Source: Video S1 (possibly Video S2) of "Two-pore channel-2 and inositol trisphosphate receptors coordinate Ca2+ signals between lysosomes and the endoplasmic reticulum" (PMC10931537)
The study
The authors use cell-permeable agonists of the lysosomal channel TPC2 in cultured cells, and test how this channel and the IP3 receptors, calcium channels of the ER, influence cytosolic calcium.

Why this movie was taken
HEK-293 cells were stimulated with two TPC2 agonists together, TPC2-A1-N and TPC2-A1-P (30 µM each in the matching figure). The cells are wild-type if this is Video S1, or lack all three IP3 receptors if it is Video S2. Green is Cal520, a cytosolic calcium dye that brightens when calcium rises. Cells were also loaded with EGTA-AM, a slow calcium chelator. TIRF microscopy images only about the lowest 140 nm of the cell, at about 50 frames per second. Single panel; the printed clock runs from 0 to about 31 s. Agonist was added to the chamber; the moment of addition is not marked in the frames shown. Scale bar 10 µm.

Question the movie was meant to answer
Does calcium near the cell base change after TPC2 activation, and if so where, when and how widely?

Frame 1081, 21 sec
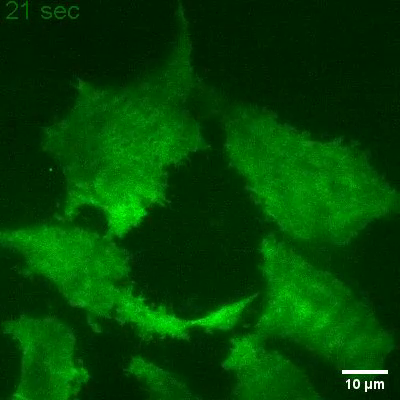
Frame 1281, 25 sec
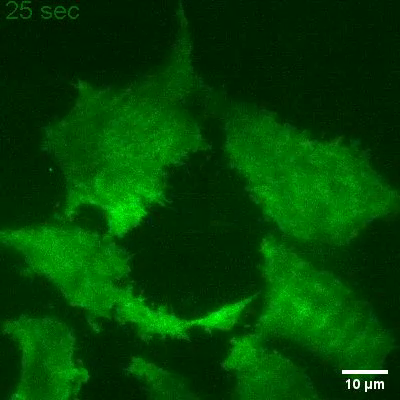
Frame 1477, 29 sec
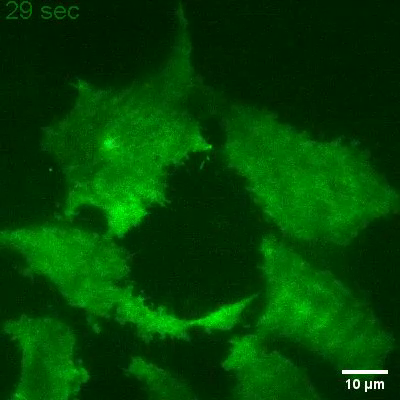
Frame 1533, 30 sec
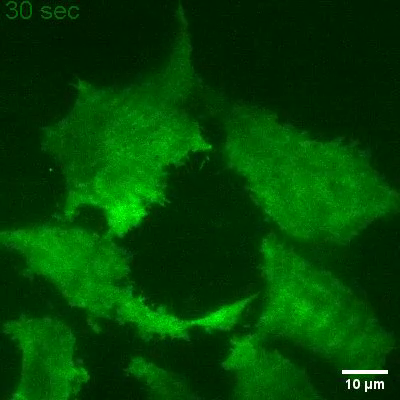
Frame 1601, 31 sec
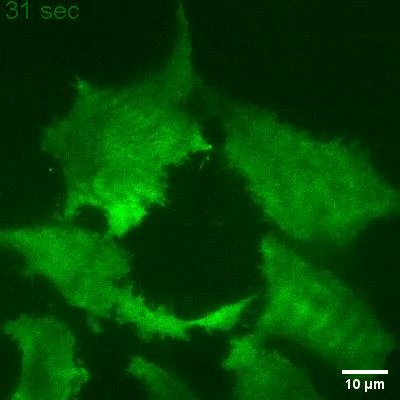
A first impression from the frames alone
One cell goes from isolated local releases to a sustained rise that appears to start at a cell tip, not at an established release site. Frames: the gap-facing point is dim at frame 1418, sharply bright by frame 1463, and still bright at frame 1601. Per the notes, signal 8 µm inward follows within a fraction of a second, the far lobe about 1.5 s later, and the whole base ends 12–20% up while neighbours stay level. Established: with EGTA loaded, local releases are expected to stay uncoupled, and global IP3 signals usually involve diffuse ER release. Inference: the strongest interior puff site did not launch the rise, because it fired near frame 1477, after the tip was already bright. A tip source such as calcium entry, or a lysosome or ER site at the edge, may trigger the switch.

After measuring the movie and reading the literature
Long calcium rise starts at a cell point
In one of nine sampled cell regions under two TPC2 drugs, calcium rose abruptly in a thin point facing a gap and, about half a second later, began to climb across that cell's whole base; what opened the source, and whether it caused the climb, is untested.

What cannot be tested here comes first. The movie has no calcium-free bath, no blocker and no calcium-blind dye, so the source of the calcium and any cause-and-effect link are unproven. This is also one event, in one of nine sampled regions, and in none of five other movies, none of which repeats the same condition.

The event itself is real. The cells match the wild-type N+P row of Fig. 3C, so this is Video S1. The gap-facing point of the upper-left cell starts to brighten at about frame 1421 and reaches 2.5-3.6 times baseline. It stays high until the movie ends 3.5 s later. It does not move, and faint filaments already present at frame 1 brighten in place. The other eight regions stay within 3% of their level.

The order also holds for the far base. With both repeat firing sites widely excluded, four fit windows place the start beyond 14 µm at about 1442-1460, some 0.4-0.8 s after the tip. Closer in, at 5-11 µm, the fit is sensitive to the window and can even precede the tip, so order there is unresolved. An earlier fit that put part of the far base first disappeared with wider exclusion. A simple diffusion model leaves the far rise unexplained; a uniform ramp helps a lot but does not fit fully.

Several measurements limit the story. The interior puff site had earlier stayed high for about 4 s, longer than the tip was watched, so a lasting rise is not peculiar to the tip. A distant corner was already bursting, and the base had earlier drifted up by about 10%. A halo across the gap reaches half-rise before the tip does, so the source may lie beyond it. Fig. 1A shows that N+P rises survive EGTA in HeLa cells, so a global rise with EGTA is not surprising.

I therefore hold the order as shown, a trigger by the tip as about even with coincidence, and the source as undecided between store release and entry. The main interior puff site did not start the rise, since it fired later.

The paper pictures the bright tip but does not circle it, and I found no mention in the passages read. Local and diffuse release together are known from PMC7253181, and the agonist can act without TPCs. What is left is one example of an edge source preceding a diffuse rise under TPC2 agonists.

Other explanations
Source: 1. Prolonged store release in the tip (~40%). For: agonists present; an interior site in the same cell stayed high for 4 s; another corner fires repeatedly. Against: no earlier firing at this tip; smoother and steadier than the flickering sites.
2. Plasma-membrane entry (~35%). For: calcium in the listed bath, thin process. Against: no blocker or calcium-free control; duration is not distinctive.
3. Membrane tear or stretch at the contact (~15%). For: single abrupt start beside a neighbour. Against: no visible retraction or dye loss; no test dye.
4. Focus, height or spreading artefact (~5%). Against: stable outline and registration, filaments brighten in place, flat neighbours. Remaining ~5%: other.
Link: 5. Coincidence, a cell-wide rise due anyway (~45%; trigger by the tip ~45%; reverse or common cause ~10%). For: the far rise is almost synchronous; N+P is expected to go global; the paper's Fig. 1A shows N+P global rises surviving EGTA in HeLa cells, so a global rise with EGTA loaded is not itself surprising; another corner was bursting. Against: the far rise begins within ~0.4-0.8 s of the tip in a 30 s record and is the largest 3.4 s rise in it, in the one cell with the tip event.
Halo: process of the responding cell over or under the neighbour (~60%), scattered light (~25%), neighbour's own edge (~15%); neighbour body unchanged.

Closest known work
Nearest: PMC7253181 (opened selected passages). Same: global calcium signals in HEK cells combine local puffs, commoner at the periphery, with a diffuse rise, also seen with EGTA loaded. Different: IP3 or carbachol, mostly calcium-free bath; no single persistent tip source in the passages read. What is left as new: one example, under TPC2 agonists, where a persistent edge source precedes the diffuse rise.
PMC10931537 (source; selected passages, Figs 1, 3, 4): shows the bright tip without comment.
PMC9346130 (opened selected passages): tuffs under the same agonists; no tip-first rise in the passages read.
PMC12446622 (opened selected passages): TPC2-A1-N raises calcium without TPCs, so the trigger need not be TPC2.
PMC9414478 (opened selected passages): store-operated entry and filopodia; a morphology study.
Search hits not opened: PMC6127726, PMC8302619, PMC9970828.

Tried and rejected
Rejected by measurement: tip motion or image shift, illumination step, codec refresh at onset, pure diffusion as a full account.
My own claim rejected: that a plateau over 3 s separates the tip from other sites; the interior puff site stayed above 1.2x for 201 frames.
Earlier results that went the other way: short-window fits put the 23-33 µm zone before the tip, not reproduced after wide exclusion. Long-window fits put 5-8 µm at 1397-1409, before the tip, which I attribute to curvature but did not prove. Detrended correlations with the tip were -0.77 for the bottom lobe and 0.60 for the right cell, so the halo's 0.91 is weak evidence alone. The 1 s far-base ramp is no steeper than an earlier one.
Searches for edge-started waves, wound entry and local-to-global entry gave no close match.

